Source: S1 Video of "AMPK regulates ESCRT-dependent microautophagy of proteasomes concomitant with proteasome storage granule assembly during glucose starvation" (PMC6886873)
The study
The authors grow budding yeast (Saccharomyces cerevisiae) in medium with little or no glucose, or without nitrogen, and follow fluorescently tagged proteasome subunits to learn where proteasomes go and how they are degraded. In carbon-starved yeast, proteasomes are already known to leave the nucleus and collect in cytoplasmic proteasome storage granules (PSGs).

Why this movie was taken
It is one of three matching movies, each with a different tagged subunit. Here it is Pre10-GFP (green), a subunit (α7) of the proteasome core particle. The cells are atg8Δ pep4Δ prb1Δ: loss of ATG8 blocks macroautophagy, and loss of the two vacuolar proteases blocks most or all breakdown inside the vacuole. They were kept in low glucose (0.025%) for about 1 day at 30°C. Live confocal time-lapse: 40 frames, 1.27 s scanning time each, about 49 s in total. Panels: left, GFP; middle, bright field; right, the two overlaid. No clock is printed. Scale bar 2 µm.

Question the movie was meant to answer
Where in the cell is the tagged core particle relative to the vacuole, and does its position or the surrounding structure change over this time?

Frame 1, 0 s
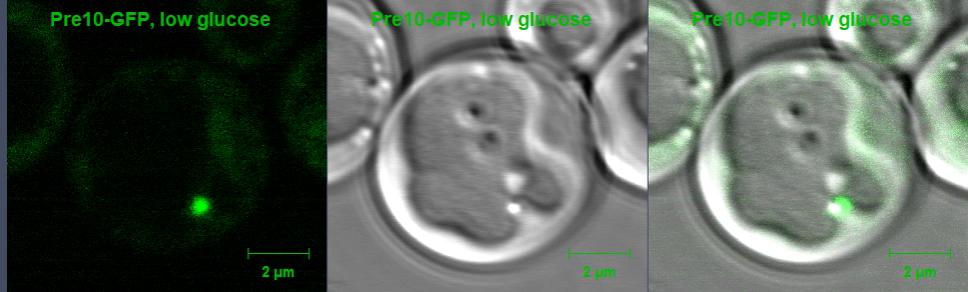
In growing yeast most proteasomes sit in the nucleus, where the core particle does the proteolysis and regulatory particles select and feed in ubiquitinated proteins. As carbon runs out, proteasomes leave the nucleus and gather in reversible PSGs, which seem to shelter them from autophagy for reuse [PMC11911490]; others can be delivered to the vacuole, the yeast lysosome, and destroyed. Pre10-GFP marks the core particle. Without Atg8, autophagosome delivery is blocked, but the vacuole might still engulf cargo directly with its own membrane (microautophagy). Without Pep4 and Prb1, such cargo should persist inside, so the movie can test where the core particles lie and whether the membrane around them changes.

After a day in low glucose, this cell has concentrated core particles into one compact focus. The faint diffuse pool that remains is brightest in a patch within the bay of cytoplasm that indents the vacuole, probably a nucleus that still holds some core particles, although no marker confirms it. The vacuole fills most of the cell, its lumen dark for GFP, and holds two small round bodies that are probably undegraded material. Its boundary is deeply folded, and the focus sits at the fold beside refractile granules, possibly lipid droplets. On the opposite margin the vacuole is already kinked inward, and a boundary runs from the kink into the lumen. One optical section cannot tell a PSG lodged in a cytoplasmic cleft from one being enclosed by the vacuole or already inside it.

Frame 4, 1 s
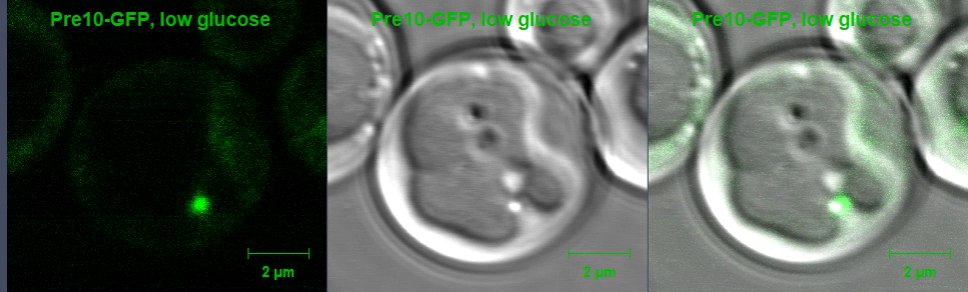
The core particles stay put while the vacuole around them flexes slightly. The Pre10-GFP focus keeps its size, brightness and place beside the refractile granules at the fold, so within about a second this cell neither disperses the cluster nor carries it into the lumen. A free granule this small might be expected to jiggle visibly in fluid, so it is probably held by crowded cytoplasm or by membrane, though one interval is weak evidence.

The vacuole's lower margin, scalloped a moment ago, is now somewhat smoother, while the deep fold remains. Such quick, small shape changes suggest a slack membrane with more area than its volume requires, moved by thermal or cytoplasmic forces; they do not by themselves show engulfment. The two lumenal bodies stay close together, but the lower one looks broader and blurrier, as if it had drifted slightly through the focal plane, which would fit loose material in a fluid lumen.

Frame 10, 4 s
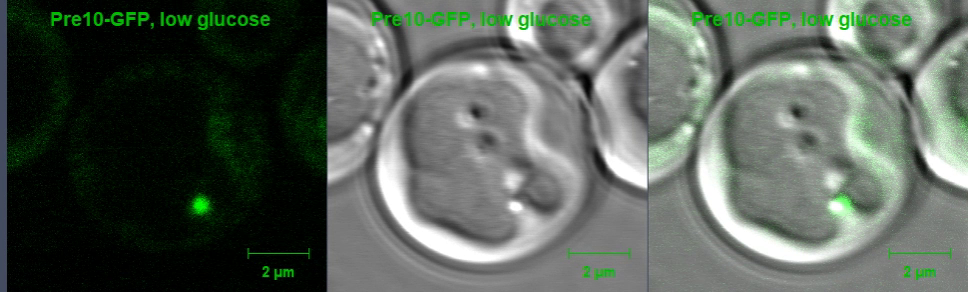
The cell holds its core particles in the same place for about three more seconds. The Pre10-GFP focus stays compact and overlaps one edge of the lower refractile granule, so the two probably share a confined pocket, though contact alone does not show that they are bound. A narrow strip of cytoplasm seems to lead from the cell periphery to this spot, between the main vacuole and its small GFP-dark lobe. That favours a cluster in a cytoplasmic cleft, but one plane cannot show whether the membrane has closed around it. The fold keeps its shape apart from slight flexing, with no sign of progressive engulfment.

The two lumenal bodies also keep their spacing. My earlier idea of loose material in a fluid lumen now looks weaker: objects this small should wander visibly in watery fluid, so they are probably tethered, joined to the membrane, or slowed by a viscous lumen.

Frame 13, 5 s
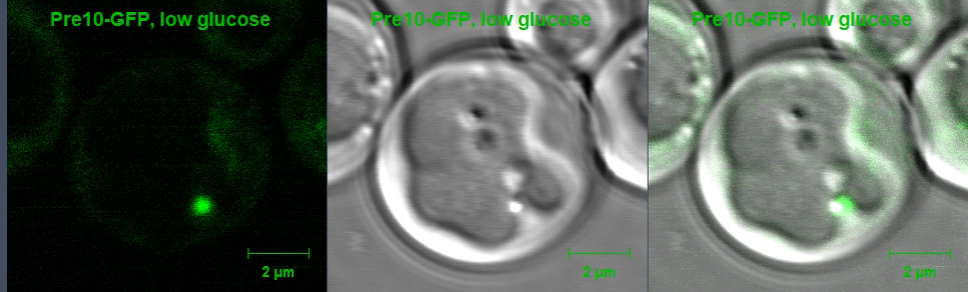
The cell keeps its core particles in the same pocket over this second or so. The Pre10-GFP focus stays compact against the lower refractile granule; any shift is below about 0.1 µm, too small to call movement. The fold and the small vacuolar lobe keep their arrangement, and the strip of cytoplasm still reaches the focus from the periphery, so the vacuole shows no sign of closing around it.

In the lumen, the upper body holds its place, while the lower one again looks broader and its dark centre moves about 0.1 µm toward the upper one. It probably jostles sideways and through the focal plane, which fits limited mobility better than free drift.

The remaining diffuse Pre10-GFP stays strongest in the bay of cytoplasm that indents the vacuole, where the patch is about one and a half times as bright as the cytoplasm beside it. That favours a nucleus retaining some core particles over simply thicker cytoplasm, although without a nuclear marker this is a guess.

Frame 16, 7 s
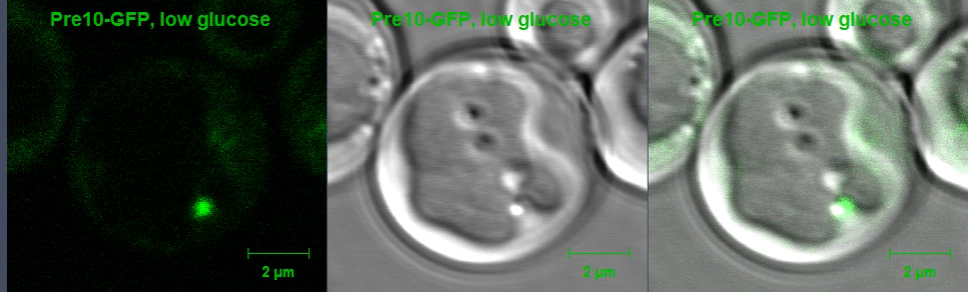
The cell still keeps its core particles paired with the lower refractile granule. Any displacement of the Pre10-GFP focus is about 0.1 µm or less, close to the uncertainty between scans, and the granule keeps its contact with it. This persistence fits a shared pocket, but not necessarily direct binding. The small vacuolar lobe and the strip of cytoplasm reaching the focus also remain, so nothing indicates closure around it.

The vacuole keeps flexing: its outer margin, away from the focus, changes its scalloping while the deep fold persists. That again suggests slack membrane rather than local, directed engulfment.

In the lumen, the lower body regains a darker, compact centre after looking broad and blurred, which supports reversible movement through focus rather than a change in its size. The upper body shifts sideways by only 0.1–0.2 µm, so both bodies probably jostle within limits. Neither carries a visible Pre10-GFP signal, so they are not evidence of core particles already delivered to the vacuole.

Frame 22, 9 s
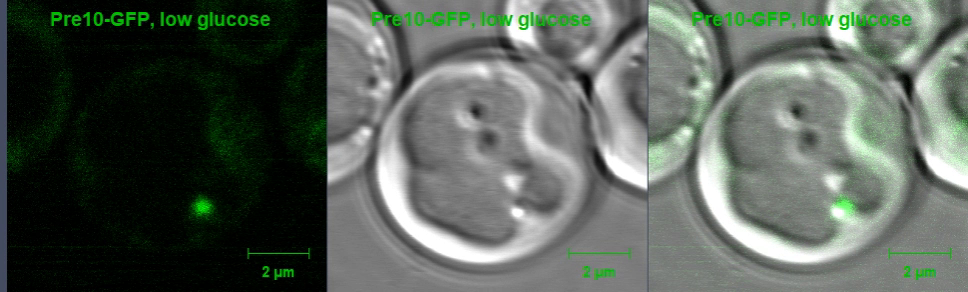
The vacuole sharpens a standing crease on the side opposite the core particles. Its membrane already bends inward at this place, but by 8 s the bend is a clear cusp, and at 9 s a dark streak reaches farther from its tip into the lumen. Just below the streak the lumen stays paler, as it has since the start, so slack membrane is probably flexing over a lasting structure, such as an underlying fold or a contact between two lobes lying partly out of plane. The wedge of cytoplasm in the cusp carries only the faint diffuse Pre10-GFP, so this is not uptake of the focus.

The focus itself shifts by less than 0.1 µm and stays against its refractile granule. A membrane that moves this freely elsewhere, while the pocket barely changes, suggests that the pocket is locally stabilised, perhaps by its crowded contents or membrane contacts. The Pre10-GFP signal has fallen by about a fifth since 0 s, in the focus and in neighbouring cells alike, which points to bleaching rather than loss of core particles. The lower lumenal body broadens and blurs again, consistent with limited bobbing through focus.

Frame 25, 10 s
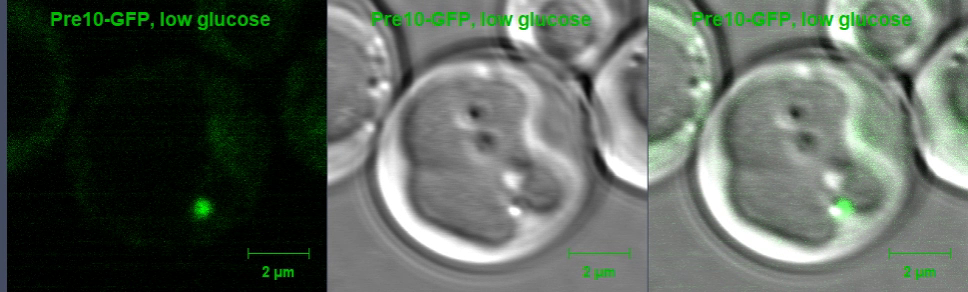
The vacuole shortens the cusp it sharpened opposite the core particles. The dark streak that reached inward from its tip draws back within about a second and leaves a blunter bend at the same place. This quick reversal fits slack membrane flexing under thermal or cytoplasmic forces. The boundary between darker and paler lumen at this level does not fade with the streak, however, so the structure behind the crease persists while the margin moves; an underlying fold or a contact between lobes both remain possible. Nothing pinches off into the lumen, so the crease was not an uptake event in this plane.

The Pre10-GFP focus keeps its position and compactness against the lower refractile granule. The small lobe and cleft persist, so the core particles' pocket remains steadier than the far margin. The lower lumenal body stays blurred beside the sharper upper one.

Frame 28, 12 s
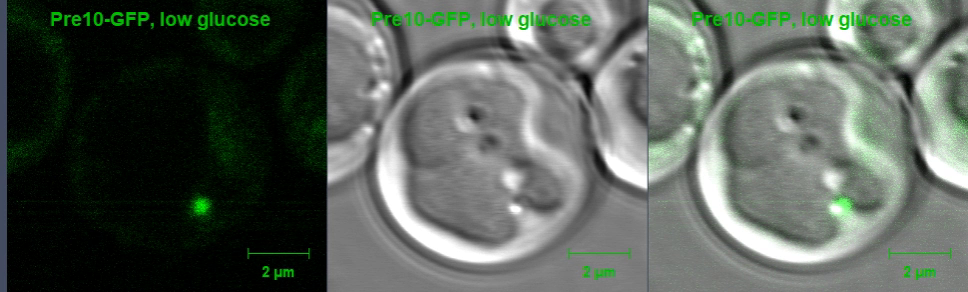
The vacuole extends the streak again on the side opposite the core particles. The bend itself changes little, but by 12 s a short dark line runs from it into the lumen, farther than at 9 s, with the paler zone below it as before. Repeated lengthening at one place suggests that this stretch has a preferred hinge, perhaps slack membrane lying over a persistent fold or a contact between lobes that moves through the plane. No vesicle pinches off there.

The Pre10-GFP focus and its refractile granule may shift together, but by less than 0.1 µm, close to scan uncertainty. They remain paired while the floor of the neighbouring vacuolar lobe becomes smoother and the upper granule looks broader, so the pocket's borders flex a little without visibly enclosing the core particles. The lower lumenal body moves sideways by about 0.15 µm, again consistent with confined jostling.

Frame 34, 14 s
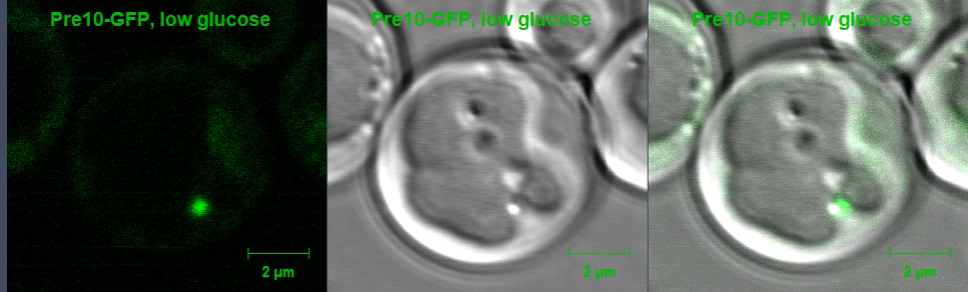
The cell keeps its core particles in the same pocket while the vacuole's far margin goes on flexing. The crease opposite the Pre10-GFP focus softens at 13 s, then sharpens by 14 s at the same place, and the pale-edged boundary still reaches from it into the lumen. This fits a hinge over a lasting fold or contact, although membrane tilting through the plane could look alike. Nothing pinches off.

The focus and its refractile granule shift by less than 0.1 µm, so they remain neighbours without any resolvable transport. The dark border of the small lobe arches over the focus and runs on as the lobe's floor, leaving the pocket open toward the strip of cytoplasm below. That is the outline expected of cytoplasm pushing into the vacuole, with no sign of closure.

The upper lumenal body makes the largest move here, about 0.2 µm away from the lower one's level, mostly within the last scan. The lower body drifts nearly as far sideways over the same two scans. Their spacing barely changes, but both stay near their usual places, again fitting restricted motion.

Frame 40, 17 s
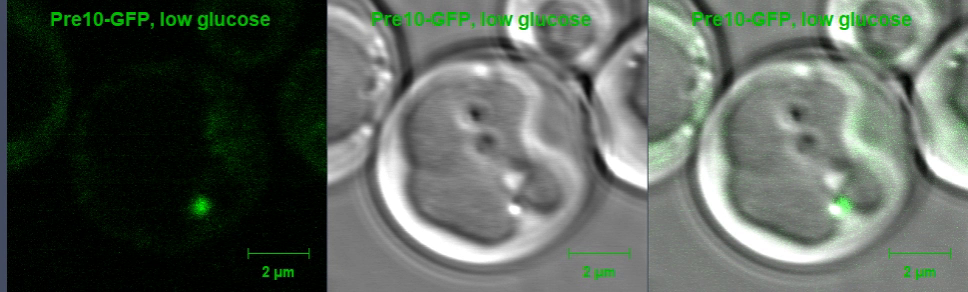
The cell still holds its core particles in the pocket, with no sign of progress toward enclosure. The Pre10-GFP focus and its refractile granule stay paired, any shift being about 0.1 µm or less, and the upper granule keeps its tapered shape. The small lobe and cytoplasmic strip also persist. On the opposite margin, the crease eases only slightly and remains a notch at the same site, which again fits a hinge or underlying fold.

The faint pool in the cytoplasmic bay keeps its elongated patch through the interval, brighter than the cytoplasm beside it in every scan. Its outline changes from scan to scan because so dim a signal is noisy, but its persistence favours a nucleus retaining some core particles over simply thicker cytoplasm. Nothing suggests export.

In the lumen, the upper body moves roughly 0.1–0.2 µm toward the lower one, which barely moves. They therefore jostle partly independently, making a rigid link between them less likely, though both remain confined.

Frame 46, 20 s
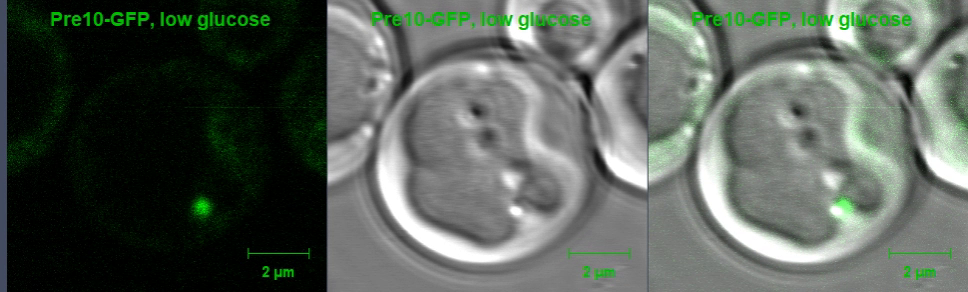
The vacuole's far margin relaxes somewhat while the core particles stay in their pocket. The crease opposite the focus is shallower at 18 s than before and remains a modest bend at 20 s, with the same pale-edged boundary reaching into the lumen, and nothing pinches off there. The Pre10-GFP focus keeps its contact with the refractile granule, and the upper granule stays tapered. The small lobe's outline looks rounder at 20 s, probably from slight flexing or tilt, but the cytoplasmic strip persists, so this is not closure.

The faint Pre10-GFP patch in the bay is strongest along its vacuole-facing edge and dimmer in its middle. It is still brighter than the surrounding cytoplasm, so it still fits a nucleus that keeps core particles, with a poorer zone inside that could be the nucleolus; this is a guess at so dim a signal.

The lumenal bodies briefly approach each other. By 18 s the gap has closed by about 0.15 µm, the lower body moving most, and by 20 s the upper one has moved back. They separate without joining, which fits confined jostling.

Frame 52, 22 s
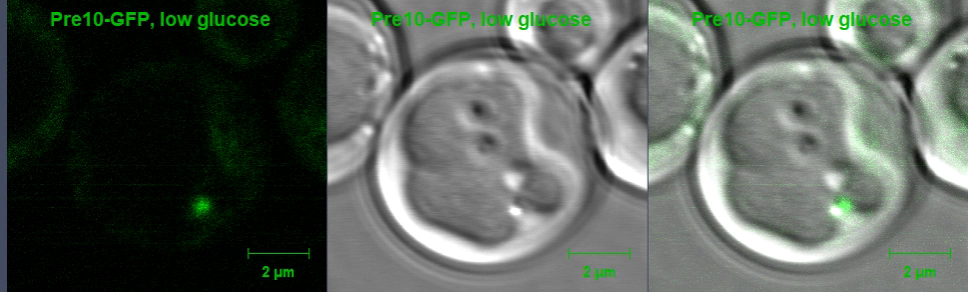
The cell keeps its core particles in place while the vacuole's far margin opens and folds again. The crease opposite the focus is almost smooth at 21 s, and by 22 s it is again a distinct notch with a dark tip. One scan is enough for the change, as expected of slack membrane bending at a hinge or of a fold tilting through the plane. The boundary inside the lumen stays at its level through both states, and no vesicle is left behind.

The Pre10-GFP focus stays beside its refractile granule in the pocket but has dimmed steadily, to about two-thirds of its starting signal. The diffuse pool and neighbouring cells have faded too, so bleaching is the likely cause rather than dispersal or degradation. The small lobe and cytoplasmic strip persist, with no sign of closure.

The diffuse patch in the bay varies in shape from scan to scan but remains brighter than the cytoplasm around it, which still fits a nucleus retaining some core particles.

The lower lumenal body broadens, then regains a darker core, again consistent with confined bobbing.

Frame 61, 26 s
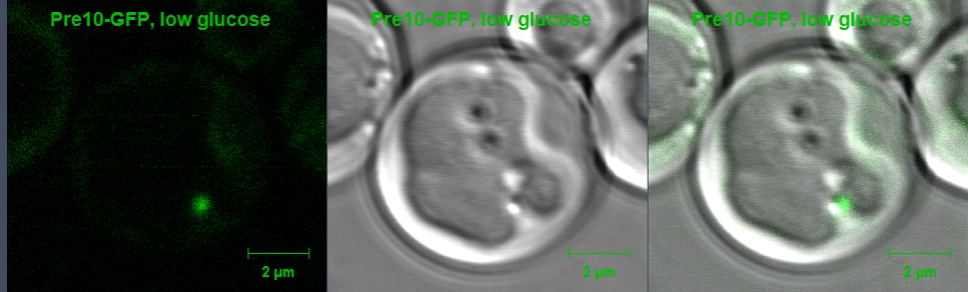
The cell leaves its core particles where they were, and the vacuole's far margin gradually relaxes. The notch opposite the focus becomes shallower from 23 s and is almost flat by 26 s, while the pale-edged boundary in the lumen stays as clear as before. The margin evidently need not stay creased for the inner structure to persist, which fits slack membrane beside a lasting fold or lobe contact lying partly out of plane.

Beside the pocket, the small vacuolar lobe looks rounder by 26 s, with a paler centre inside a darker rim. It probably tilted or swelled slightly through focus; its shape has fluctuated before, and the cytoplasmic strip still reaches the Pre10-GFP focus, so this does not show closure.

The focus shifts by less than 0.1 µm and stays against its refractile granule. It continues to dim slowly along with the diffuse pool, as bleaching would produce. The lower lumenal body jostles by about 0.1 µm and becomes compact again, still confined.

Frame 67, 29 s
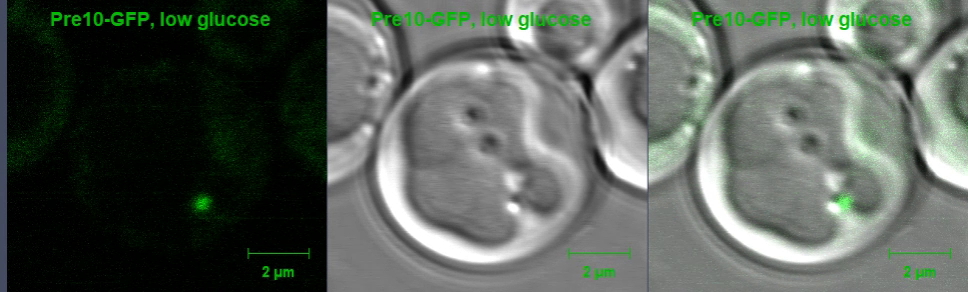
The cell makes no progress toward taking in its core particles, although the vacuolar lobe beside them flexes. At 27 s a pale, curved band crosses the lobe from the side facing the Pre10-GFP focus, and by 29 s it has gone, leaving a rounder, more even lobe. The lobe's membrane probably dimpled or tilted through the focal plane and recovered. That qualifies my picture of a locally stabilised pocket: the focus and its refractile granule stay paired to within 0.1 µm, but the membrane next to them is itself mobile. The cytoplasmic strip still reaches the focus, and no GFP enters the lobe.

The opposite margin keeps only a trace of its bend, its flattest state so far, although the boundary inside the lumen remains. The vacuole's floor becomes slightly more scalloped, again fitting slack membrane.

In the lumen, the upper body moves about 0.15 µm away from the lower one, which blurs and then darkens without clear sideways movement. Both still jostle within limits, and neither carries visible Pre10-GFP.

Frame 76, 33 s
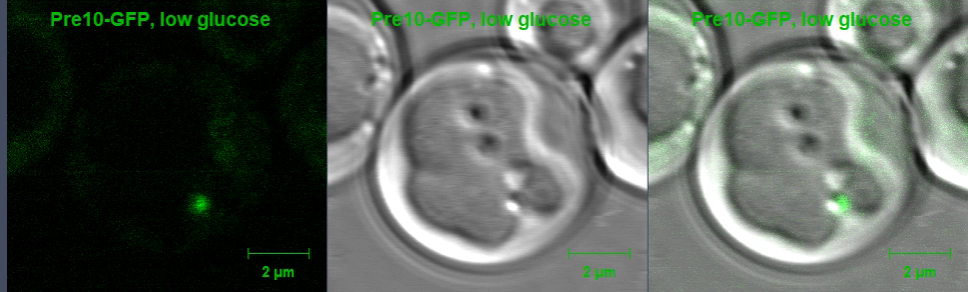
The vacuole begins to bend again at the old hinge, while the core particles stay in their pocket. The margin opposite the Pre10-GFP focus curves gradually inward from about 30 s and reaches a modest notch by 33 s. The pale patch just inside it, present throughout, brightens at 31–33 s and its upper edge becomes clearer. It is probably the edge of a membrane fold or lobe tilting farther into the plane, which favours a lasting structure under the crease over buckling of a flat membrane alone. No vesicle separates from it.

The focus shifts by less than 0.1 µm and keeps its contact with the refractile granule. The small lobe beside it again gains a paler centre and a less even outline, a fluctuation seen before, so it does not show closure.

In the lumen, the upper body dips toward the lower one until about 31 s, then returns by roughly 0.15 µm and becomes darker and more compact, while the lower one shifts by about 0.1 µm or less. Both remain confined.

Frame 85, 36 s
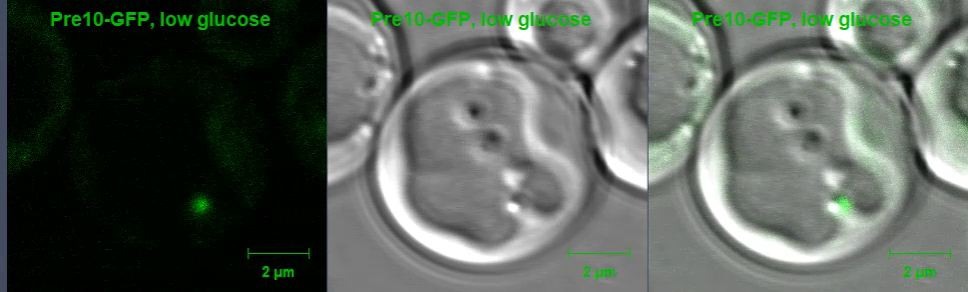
The vacuole keeps only a shallow bend at its old hinge, while the core particles remain in the pocket. The notch opposite the Pre10-GFP focus opens soon after 33 s and by 36 s is only a shallow bend, so this crease lasted a few seconds at most. The pale area in the lumen persists just inside it even as the margin smooths, which again supports an underlying fold or contact lying partly out of plane. No vesicle is left behind.

The focus shifts by less than 0.1 µm and stays compact against its refractile granule. The neighbouring lobe flexes slightly, but the strip of cytoplasm still reaches the focus, so repeated membrane motion has not advanced into visible enclosure.

In the lumen, the two bodies move about 0.1–0.2 µm in different directions, and the lower one sharpens. They again jostle partly independently, probably in a viscous lumen or on loose tethers, and neither carries visible Pre10-GFP.

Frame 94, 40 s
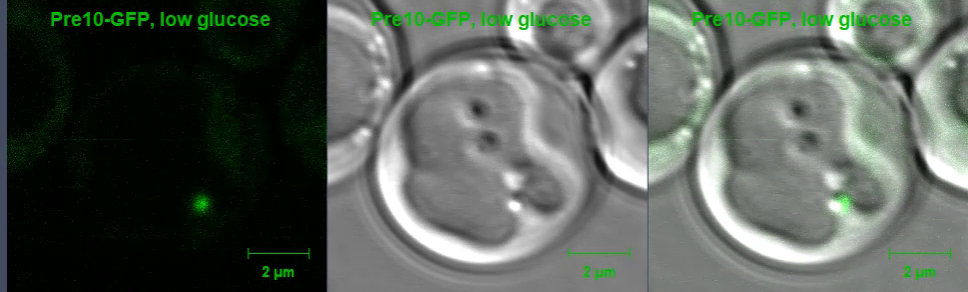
The vacuole deepens its crease at the old hinge, while the core particles remain in their pocket. The margin opposite the Pre10-GFP focus starts to bend inward by 38 s and is a distinct notch at 39–40 s, with the persistent pale patch and its boundary just inside it. Because that boundary stays whether the margin is creased or smooth, it probably marks a lasting fold or a contact between lobes, and the margin flexes over it. The notch deepens at irregular intervals, so random membrane fluctuation at a weak spot is more likely than a regular, driven cycle. No vesicle pinches off.

The focus stays compact against the lower refractile granule, with no resolvable shift. The neighbouring lobe regains a paler centre within a dark rim; this has come and gone before, so it does not show closure. The lumenal bodies shift by only about 0.1 µm, still confined and without visible Pre10-GFP.

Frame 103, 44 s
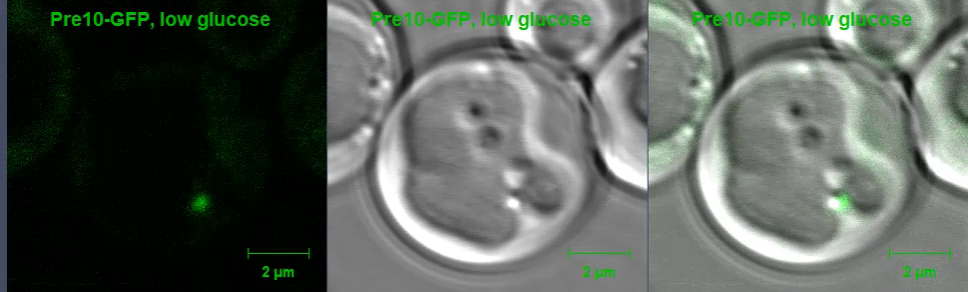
The vacuole relaxes its latest crease while the core particles stay in their pocket. The notch opposite the Pre10-GFP focus becomes shallower by about 41 s and stays a modest bend to 44 s, yet the pale patch and its boundary remain just inside it. A patch that outlasts the notch again fits a fold or contact lying partly out of plane, and no vesicle separates.

The focus stays within 0.1 µm of its place beside the refractile granule. Its signal is now about half of what it was at 0 s; the diffuse pool and neighbouring cells have also faded, so bleaching explains this better than dispersal or breakdown. The small lobe flexes, but the cytoplasmic strip persists.

The two lumenal bodies hold their spacing until about 43 s, then close the gap by roughly 0.2 µm within one scan as the lower one broadens. Moving toward each other, they are not simply carried along by a drifting cell; they probably jostle separately on loose tethers or in a viscous lumen.

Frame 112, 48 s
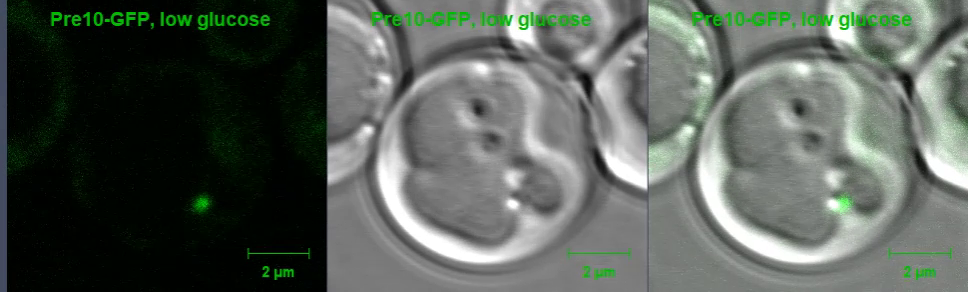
The vacuole folds more deeply than before at its old hinge, while the core particles stay in their pocket. The margin opposite the Pre10-GFP focus is shallowly bent until about 45 s, then sharpens by 46 s into a notch that is deepest at 48 s. A dark streak runs inward from it above the persistent pale patch, which fits slack membrane bending over a fold or lobe contact. No vesicle separates.

The focus is compact against its refractile granule, shifts by less than 0.1 µm and remains at about half its starting signal, as bleaching would leave it. The lumenal bodies move apart again to their usual spacing of about 1 µm, still confined and without visible Pre10-GFP.

Over the whole 48 s, the membrane flexes repeatedly without carrying core particles into the lumen. The persistent cytoplasmic strip favours a PSG in a cleft, but a single plane cannot exclude a closed compartment, and slower microautophagy could be missed in so short a recording.

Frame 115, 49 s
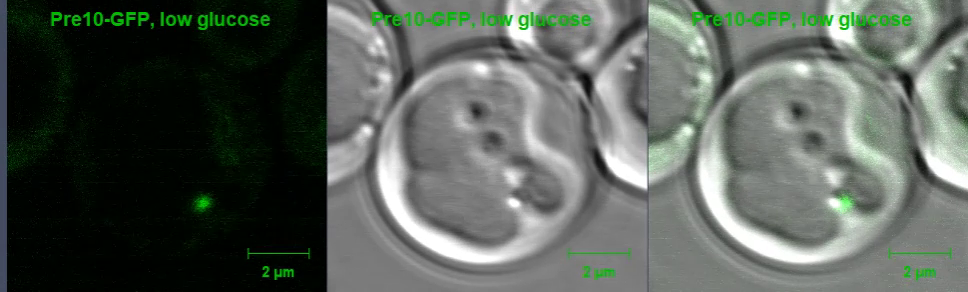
The vacuole partly relaxes its deepest crease, and the core particles stay in their pocket. The notch opposite the Pre10-GFP focus becomes shallower in the last scan, about a second later, but a clear bend remains. The dark streak inside it shortens, while the pale area below it persists more faintly. This again fits slack membrane unbending at a hinge over a lasting fold or contact, and no vesicle is left behind.

The focus stays compact against its refractile granule, with no resolvable shift, and the cytoplasmic strip still reaches it. In the lumen, the upper body moves about 0.1 µm, mostly sideways, so its spacing from the lower one hardly changes, and the lower one darkens with almost no displacement. Both still jostle separately within limits. This last interval gives no sign of core-particle uptake, but closure out of plane remains untested.

